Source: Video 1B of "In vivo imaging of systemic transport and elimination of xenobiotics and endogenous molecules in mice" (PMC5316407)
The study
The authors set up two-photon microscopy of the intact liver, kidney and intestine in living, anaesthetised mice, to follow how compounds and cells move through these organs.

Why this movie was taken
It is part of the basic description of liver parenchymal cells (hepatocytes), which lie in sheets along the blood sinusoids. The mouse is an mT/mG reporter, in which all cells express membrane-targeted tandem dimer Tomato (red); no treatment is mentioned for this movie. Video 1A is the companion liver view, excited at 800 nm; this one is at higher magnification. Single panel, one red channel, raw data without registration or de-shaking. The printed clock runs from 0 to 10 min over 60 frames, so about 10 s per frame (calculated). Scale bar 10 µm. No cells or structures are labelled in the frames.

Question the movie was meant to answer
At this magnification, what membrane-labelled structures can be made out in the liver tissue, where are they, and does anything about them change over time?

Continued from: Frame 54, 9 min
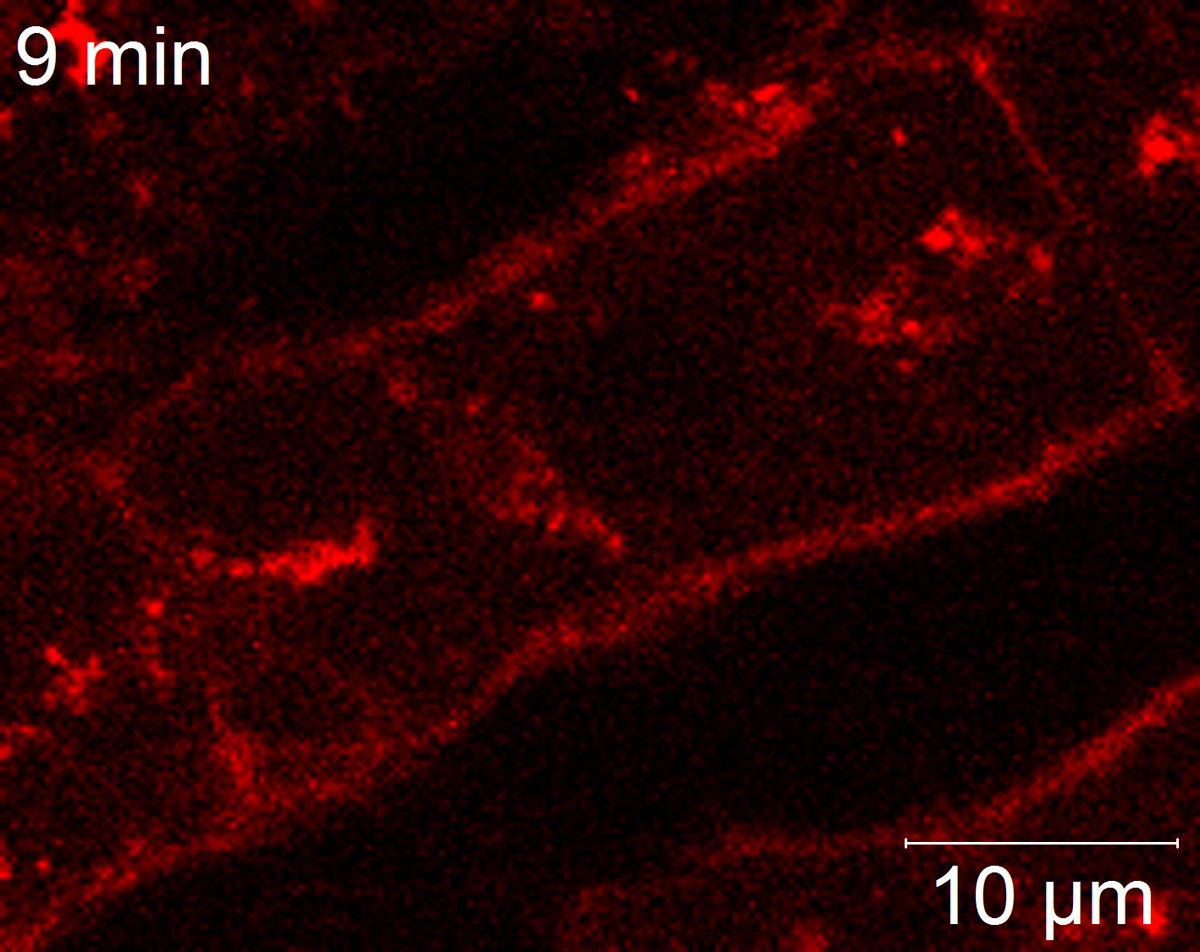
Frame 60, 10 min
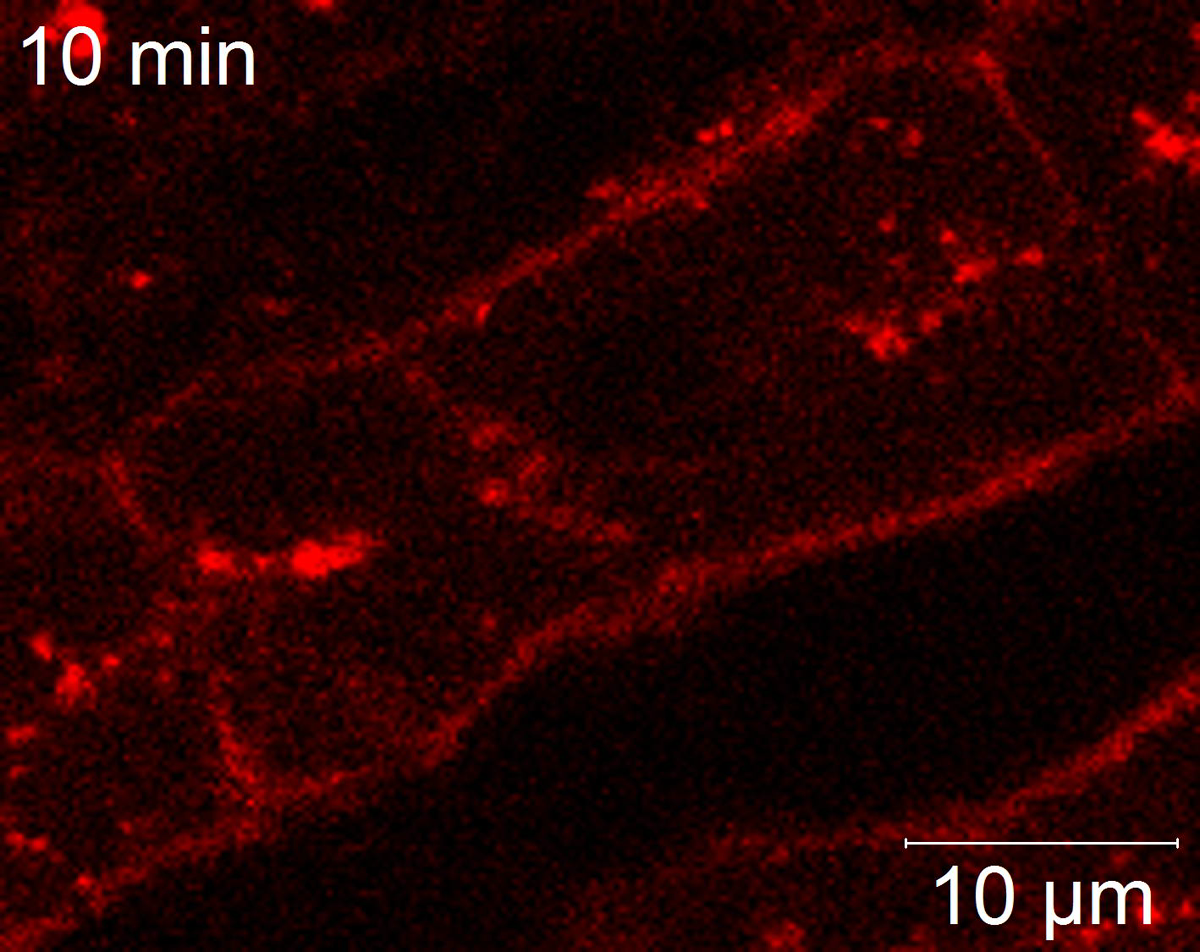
The hepatocyte plate ends with its membrane hubs in place while their contents keep changing. The mid-plate band now spans about 10 µm, from the upper sinusoidal face to within about 2-3 µm of the lower one. It keeps this course as its beads shift, and new bright ones appear within 10 s. A trafficking site needn't cross a cell so fully, so the band is most likely an obliquely cut border between two hepatocytes, flanked by endosomes, with the persistent nucleus in the far-end cell. Its upper end meets the sinusoidal face about 2 µm nearer the beaded border than the line did in the first minutes, as a tilted border would if the optical plane drifted.

Beside the beaded border, the narrow band becomes two bodies about 4 µm apart, joined by a faint bridge. The neighbour's puncta form a chain toward the same border for about 40 s, then partly break up. Both face the dark gap there, which has held its place throughout, so they fit pericanalicular endosomes and lysosomes. A similar small dark gap interrupts the far-end border near the far-end hubs, probably a second canaliculus.

The far-end hubs loosen and regroup. On the upper face's outer side, the patch flattens into the border within about 20 s, supporting retraction, before small beads reappear.

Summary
Hepatocytes keep a steady surface facing the blood while continually rearranging the membrane compartments inside. Over 10 minutes, the tdTomato-labelled sinusoidal borders, probably combined hepatocyte and endothelial membranes, stayed continuous and shifted little. Internal puncta, probably endosomes or lysosomes, changed within 10-20 s.

Groups held their places while their contents changed. The far-end hubs consolidated at 3 min, split at 4 min and were still regrouping at 10 min, which fits reversible docking. The largest body, compact at 0 min, became part of a row at 8 min and a narrow band at 9 min, then two bridged bodies at 10 min, so it was not one fixed organelle. Some puncta moved 2-3 µm in steps, passing around the nucleus, and one reversed around 8 min, suggesting two-way motor transport.

A dim disc about 6 µm wide stayed in the far-end half and is probably that cell's nucleus. A thin line crossed the plate beside it in the first minutes, and a beaded band on nearly the same course crossed it by 10 min, so the stretch is most likely two hepatocytes with a tilted border between them. Small dark gaps in both end borders persisted and are probably bile canaliculi. Focus shifts probably explain some appearances and losses.

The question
The movie largely answers this. It shows continuous borders along the dark, sinusoid-like channels, thinner or beaded borders at cell ends, and puncta or clusters in the cytoplasm (all at 0 min), plus an unlabelled nucleus-like disc and two canaliculus-like gaps, which single noisy frames show only faintly. It also shows that the borders persist while the puncta rearrange: compare 3 with 4 min at the far end, and 8 with 10 min beside the beaded border. The authors call the puncta trafficking vesicles and describe clustering near the apical membrane, which fits clusters lying about 3-4 µm from the gaps. Without a second marker, endosomes, lysosomes and lipofuscin cannot be separated, nor endothelial from hepatocyte membrane. In the authors' Kupffer-cell movie, many hepatocyte puncta are stronger than the borders in the GFP channel relative to tdTomato, so some autofluorescence is likely. One optical plane at 10 s intervals cannot prove fusion, secretion or fast transport.

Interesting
1. A dark gap about 1.5 µm wide beside the beaded border, and a smaller one in the far-end border, keep their places for 10 minutes with vesicle clusters nearby. They are probably canaliculi in cross-section, slightly wide against the usual 0.5-1 µm (PMC10481669); confidence is moderate. A fluorescent bile-acid analogue would fill a canaliculus, and LysoTracker would mark acidic organelles.

2. The mid-plate band keeps roughly one oblique course (4, 8, 10 min), and its upper end meets the sinusoidal face about 2 µm from where the early line did. A tilted border between two hepatocytes, with endosomes beside it, explains this best; a lasting tubular or Golgi-related compartment is less likely. Z-stacks with a nuclear dye would decide.

3. Beads on the outer side of the upper sinusoidal border form strings and patches (8-10 min), then flatten into it. They could be endothelial or Kupffer cell processes, or membrane of a blood cell at the wall; confidence is low. Cell-specific Cre in mT/mG mice would switch the chosen cell type to membrane GFP, and faster volumes would separate retraction from focus change.

